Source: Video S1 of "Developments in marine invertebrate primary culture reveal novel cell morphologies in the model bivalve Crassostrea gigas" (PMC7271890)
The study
The authors dissect tissues (heart, gill, mantle, adductor muscle, gonad, digestive gland) from adult farmed oysters, decontaminate them in washes, and keep them as large explants at 28 °C in a medium of Leibovitz's L15 and artificial seawater with antibiotics and antifungal. They examine the cells that come out and the condition of the explants over time.

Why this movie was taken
It is part of checking the state of whole explants in long-term culture. It shows one heart, removed from an adult oyster, 6 weeks after dissection. Hearts were cut free at the connective tissue to keep them intact. The heart is the large dark body, about 3 mm across. Transmitted light, single panel, no stain or fluorescent marker, imaged inside its culture vessel on an inverted microscope. 19 frames; no clock or scale bar is visible in the frames supplied, and the frame interval and playback speed are not stated.

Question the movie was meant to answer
Does the isolated heart change in shape or position after 6 weeks in culture, and if so, where and with what pattern over time?

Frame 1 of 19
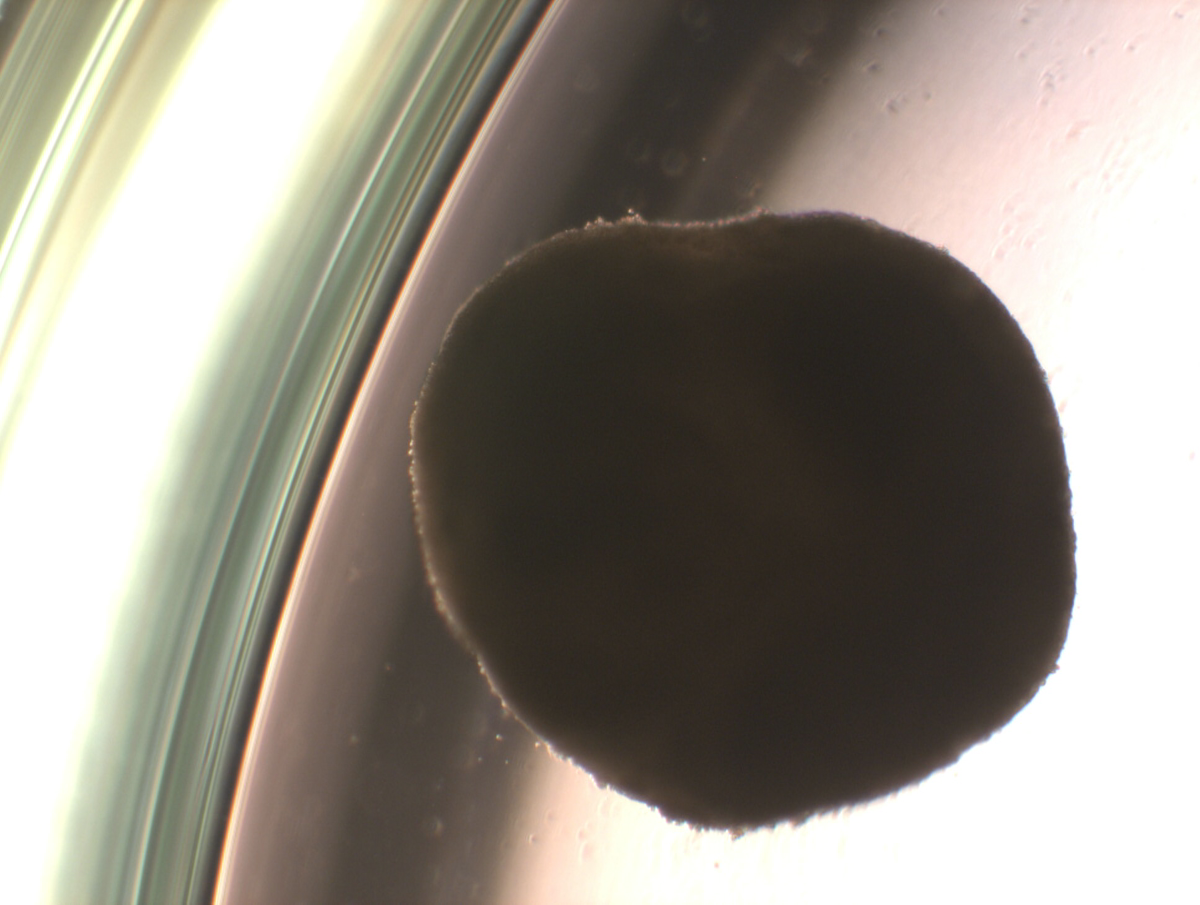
The isolated oyster heart sits in culture as a compact, intact organ, and the movie asks whether its muscle can still shorten six weeks after leaving the animal. In the living oyster, two thin-walled auricles collect haemolymph and pass it to a muscular ventricle, whose spongy meshwork of muscle bundles pumps it into the arteries. From other work, bivalve heartbeat is myogenic: the muscle cells depolarise spontaneously, calcium drives their actin-myosin filaments, and activity spreads from cell to cell, while nerves from the visceral ganglion only adjust rate and force. An excised heart can therefore beat without nerves, provided its cells keep their membranes, ion gradients and ATP supply.

Here the heart is rounded, with a continuous border and a shallow indentation on one side, perhaps a junction between chambers or the healed or contracted cut site; the chambers cannot be told apart because the thick tissue blocks the transmitted light. Its fine, granular margin could be surface cells, shed haemocytes or debris, and small bodies lie on the nearby vessel floor. The tissue has not visibly fallen apart, but that does not prove it is alive. One frame cannot show whether the muscle is relaxed, contracted or inactive; rhythmic, local movement of the border would be the test.

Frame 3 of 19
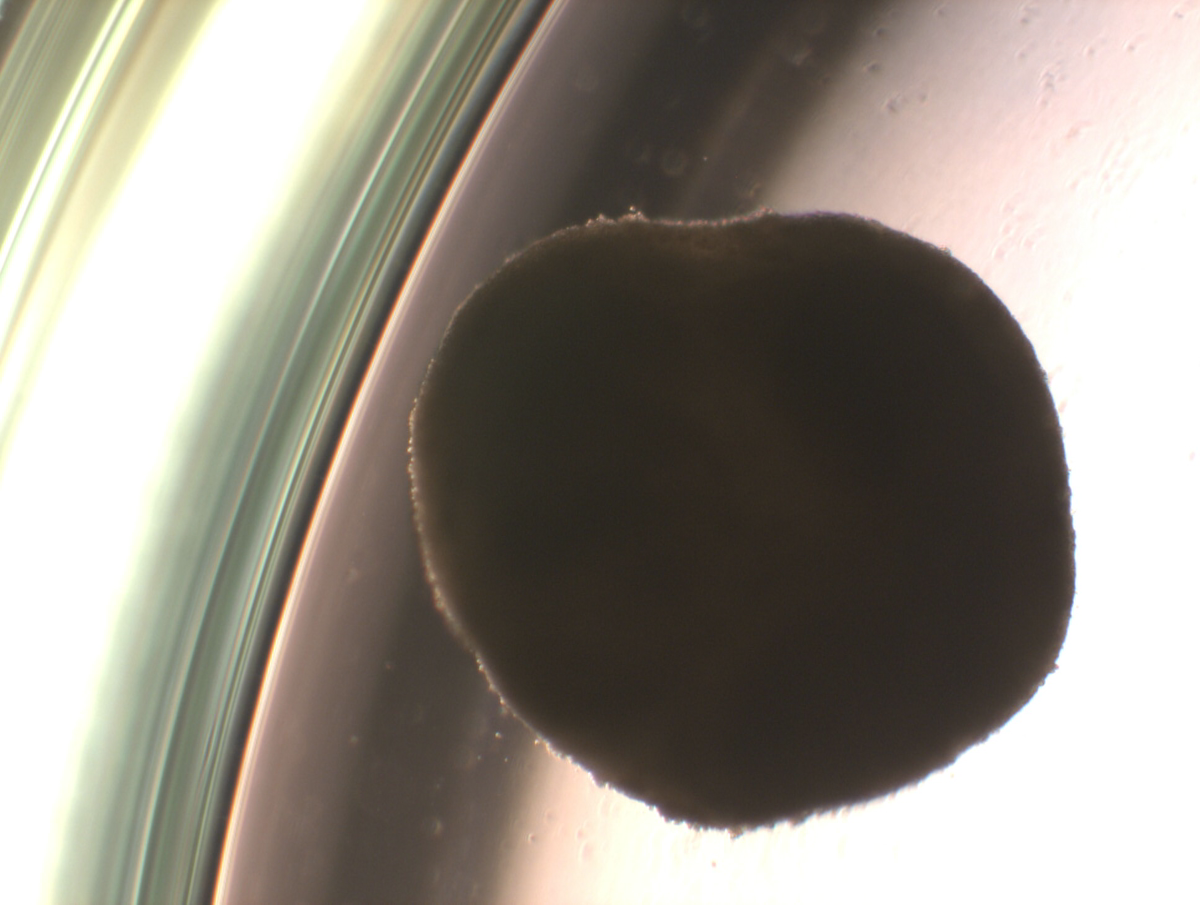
The heart muscle is slowly relaxing as the movie opens, rather than sitting still. The shoulder between the indentation and the vessel wall eases outward by roughly 10 µm (taking the heart as 3 mm across), the opposite border draws in by about half as much, and the crest of the lobe beyond the indentation slides about 20 µm away from the wall. The change is largest between frames 1 and 2 and is already slowing. The vessel wall and the more distant floor bodies do not move, so this is not stage drift, but small bodies lying right beside the heart shift with it.

A smooth, slowing change of shape fits muscle lengthening after a contraction that began before the movie: calcium is probably being cleared from the cytoplasm, cross-bridges detach and the stretched tissue recoils. That contraction is not shown, so an organ settling passively after the vessel was handled would look similar. A stroke of shortening in these muscles would decide between them, and none occurs here.

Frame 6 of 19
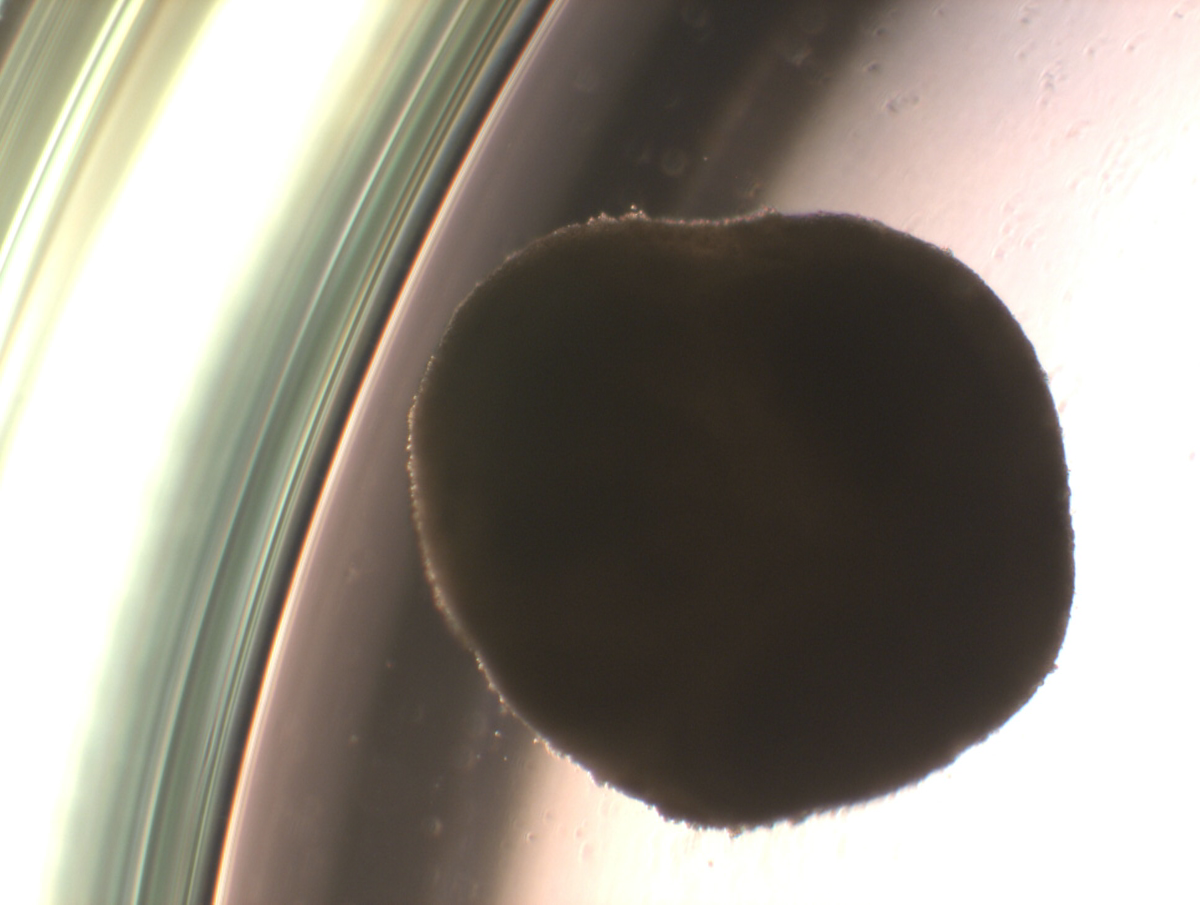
The heart muscle finishes relaxing and comes to rest without contracting again. The shoulder on the vessel-wall side eases out by a further 10 µm or so, in smaller steps at each frame, and the lobe crest slides a little further from the wall. The far border barely changes. Between frames 5 and 6 the whole border hardly moves, so the muscle has almost reached a steady length. The small bodies closest to the heart follow its last movements by a few micrometres, while those farther away stay put. The nearest ones are probably dragged along by thin strands, mucus or the medium next to the tissue.

A change that fades toward a fixed outline is what elastic tissue gives as the last force-bearing cross-bridges let go. In a myogenic heart this would be the time when the muscle membranes drift back toward firing threshold, which would not show at the border. Passive settling would also fade in this way, so living contraction has not yet been shown.

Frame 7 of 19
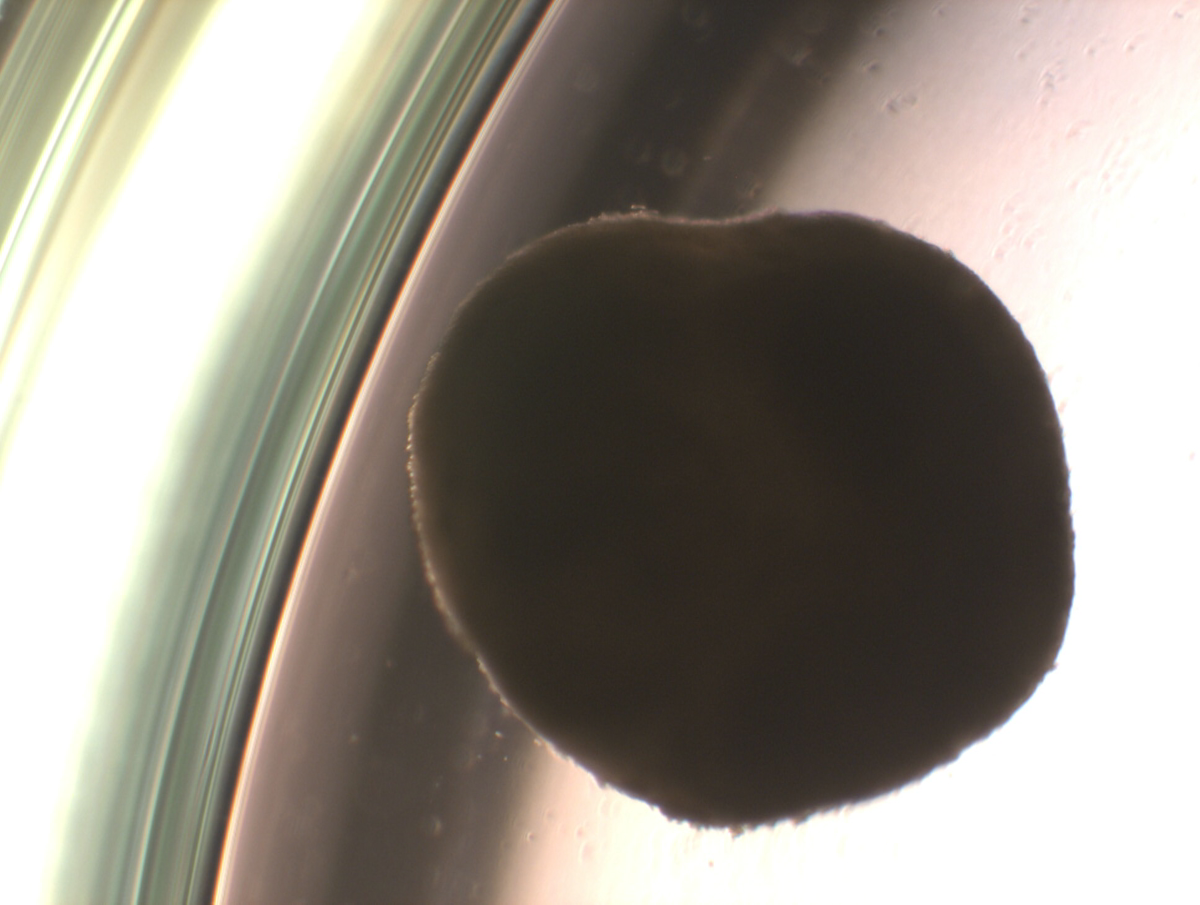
The heart muscle contracts abruptly, and this frame catches the stroke in progress. The granules on the shoulder are smeared into streaks about 50 to 60 µm long, pointing away from the vessel wall, each streak starting where its granule lay in frame 6. The crest of the neighbouring lobe is smeared the same way. The rest of the border is blurred to a lesser degree, including the lower corner and lowest margin, so the jerk reaches most of the organ and is strongest around the indentation. The vessel wall and floor stay perfectly sharp and still, which excludes a knock to the stage or loss of focus.

Motion this fast, completed within one exposure after several frames of slow relaxation, fits a synchronised muscle twitch. Probably an action potential has spread through coupled muscle cells, calcium has risen in many of them nearly together, and the bundles near the indentation have dragged the surface sideways. Shoulder, indentation and crest all travel in one direction, so the surface is first swept across rather than drawn together. Repetition would be needed to call it a heartbeat.

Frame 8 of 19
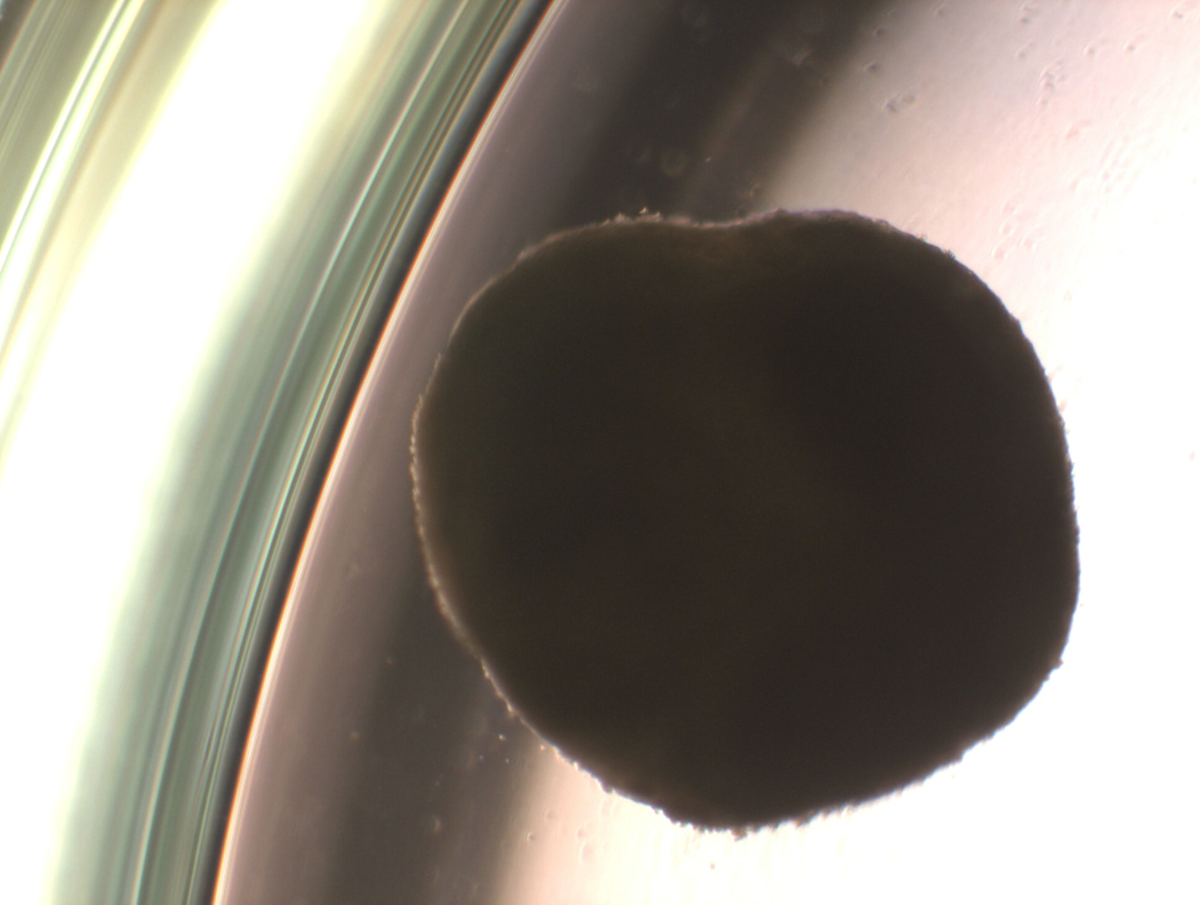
The heart muscle is now strongly shortened, and the deformation spreads from the indentation to both flanks. The granules and the lobe crest remain about 50 µm further from the vessel wall than at rest. The shoulder is drawn inward by about 30 µm and becomes angular, and the indentation is slightly deeper. The far border moves outward by 15 to 20 µm, its lower-corner granule rises, and the lowest margin slides along the floor by about 20 µm in the same direction. The border is still blurred beside the indentation and on the far flank, so these parts are still moving quickly.

The organ therefore both shifts bodily away from the wall and changes shape, since the shoulder moves in while the far side moves out, with no measurable change in its projected area. Bundles under the shoulder are probably pulling while soft tissue or trapped fluid is pushed to the opposite side. The small bodies nearest the heart are carried along, whereas those farther away stay in place, so no current in the medium is moving the organ. A partial roll in depth cannot be excluded.

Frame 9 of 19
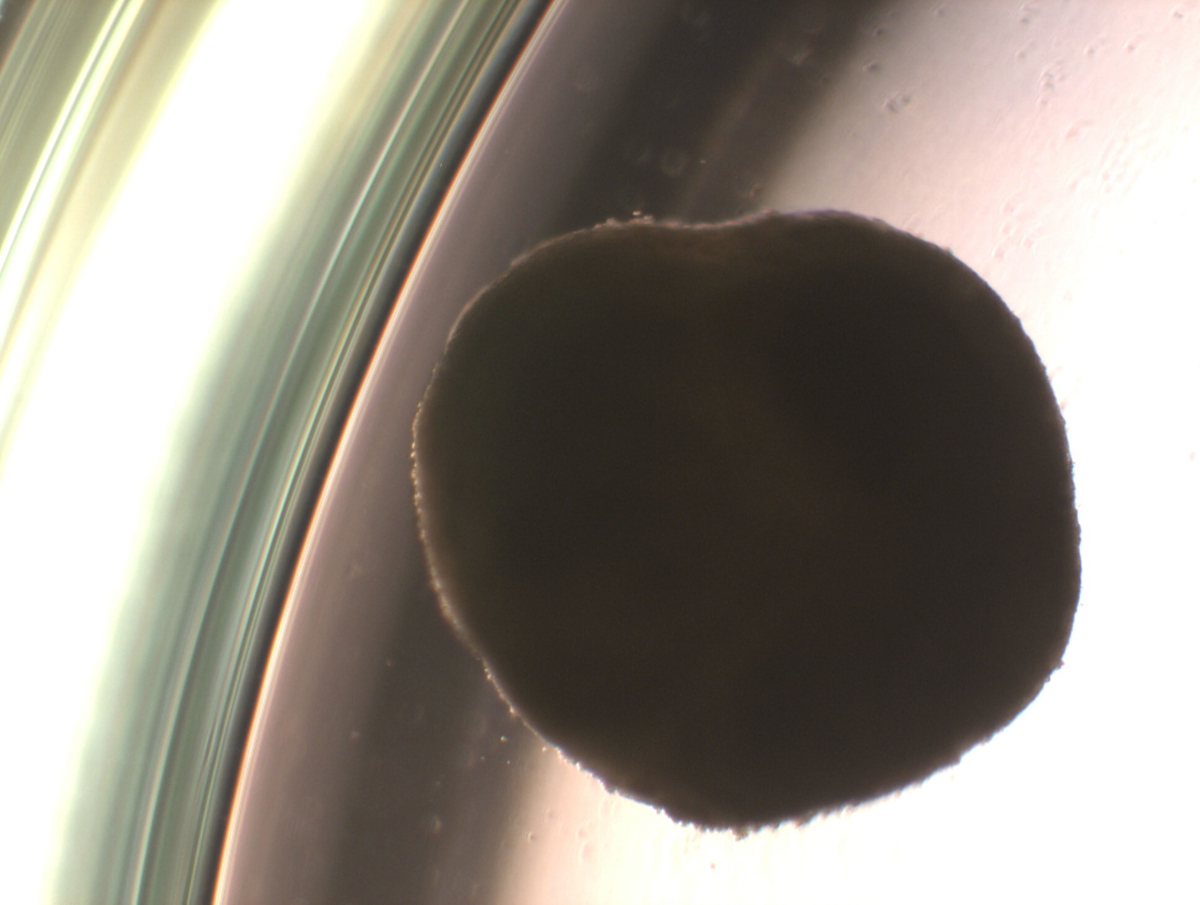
The heart reaches about its greatest overall deformation, while the surface around the indentation already swings back. The shoulder facing the vessel wall is drawn in by about 35 µm and the far border pushed out by about 25 µm. The wall-facing flank slides toward the lowest margin and the far flank slides the opposite way, so the whole organ has also turned by roughly one degree. At the same time the granules return about 35 µm and the lobe crest nearly 50 µm toward the vessel wall, close to where they lay along that direction at rest, although the granules stay pulled inward. Only the indented side is still clearly blurred; the far border is sharp again.

The first sideways sweep was thus brief, whereas the pull on the shoulder and flanks lasts. Probably one set of bundles near the indentation has twitched and recoiled while others keep their cross-bridges attached, or a second set now pulls the surface back. The movie cannot separate these. Bodily shift and turning account for about half of the border movement and the rest is change of shape, which makes simple rocking an incomplete explanation.

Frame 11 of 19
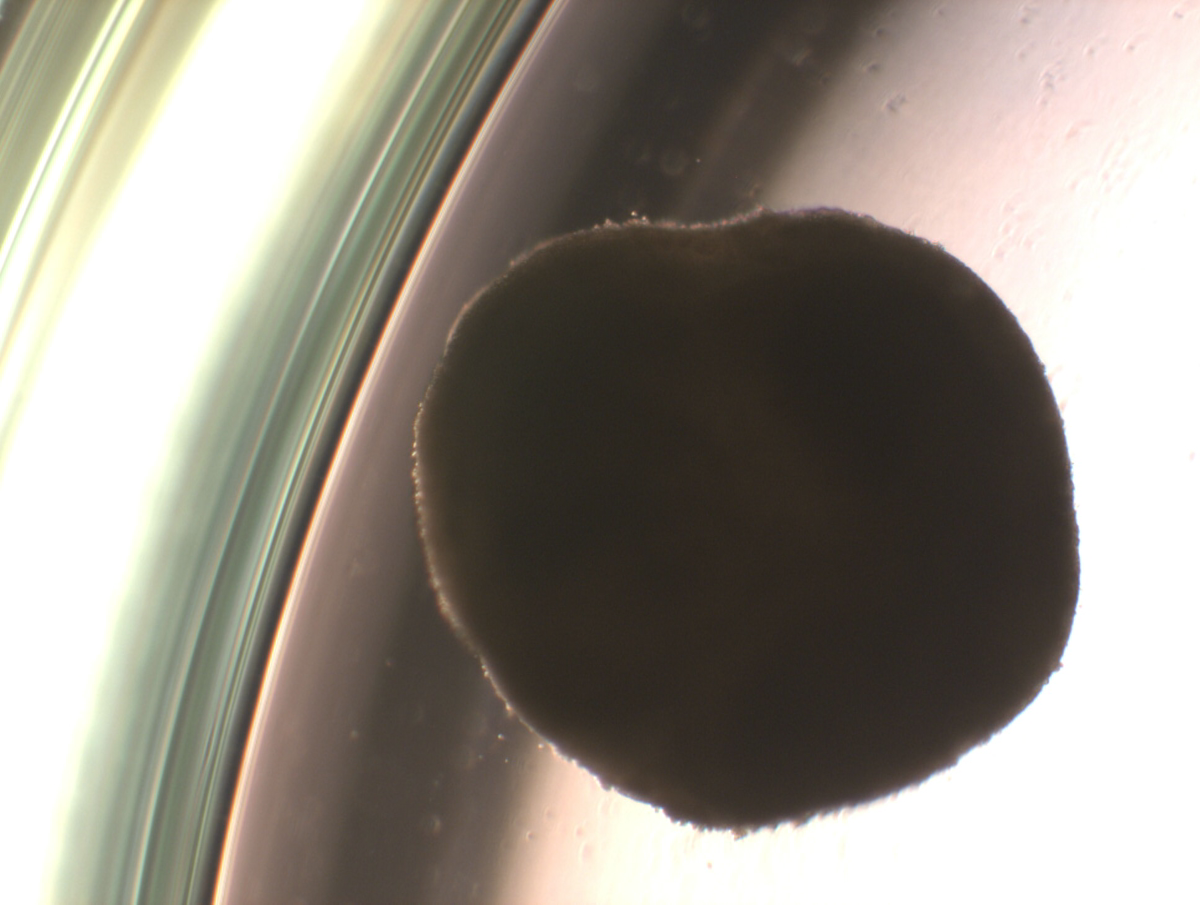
The heart muscle holds its shortened state on the shoulder while the surface across the indentation now truly shortens. The shoulder stays drawn in by about 35 µm. The lobe crest moves another 25 µm or so toward the vessel wall and the granules about half as far, so the distance between them falls to about 4% less than at rest. The far border has stopped bulging and its upper part draws in slightly. Its lower-corner granule settles back by about 15 µm, and the lowest margin begins to slide back. The border is mostly sharp, so the tissue is moving more slowly than during the stroke.

Bringing crest and granules closer together is a change of length, which a shift or turn in the plane of view cannot produce, although a tilt of that surface could mimic it. Bundles spanning the indentation are therefore probably active after the first sweep has passed. Staggered activity is plausible in a spongy wall whose bundles run in several directions, with elastic recoil on the far side already beginning while the shoulder remains tense.

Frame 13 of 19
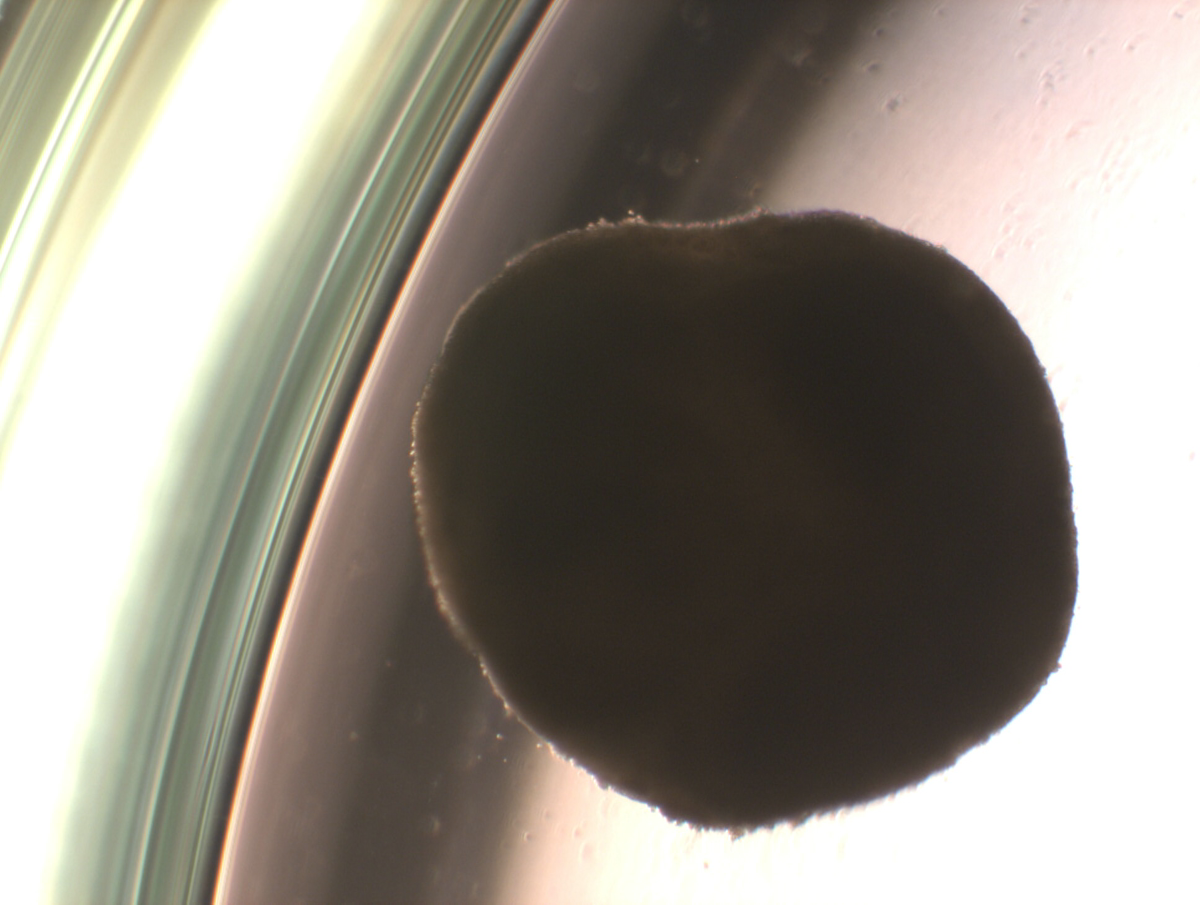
The heart muscle has begun to relax, and the deformation of its flanks is reversing. The shoulder facing the vessel wall recovers about a third of its inward displacement, and its granules slide back away from the indentation. The far border draws in by about 10 µm, and the lowest margin slides back toward the wall by 10 to 15 µm, so the whole organ returns as well as changing shape. The distance across the indentation, by contrast, has lengthened by only about 1% and remains clearly shorter than at rest.

The flanks thus let go before the tissue spanning the indentation. Probably calcium is being removed from the muscle cells, cross-bridges detach, and the compressed or stretched tissue recoils, with some bundles lagging behind. The return is smooth and much slower than the stroke that produced the deformation. Fast shortening followed by slow lengthening is the course of a muscle twitch with an elastic, viscous load, but a pushed organ settling back would also return slowly, so the time course alone does not settle the matter.

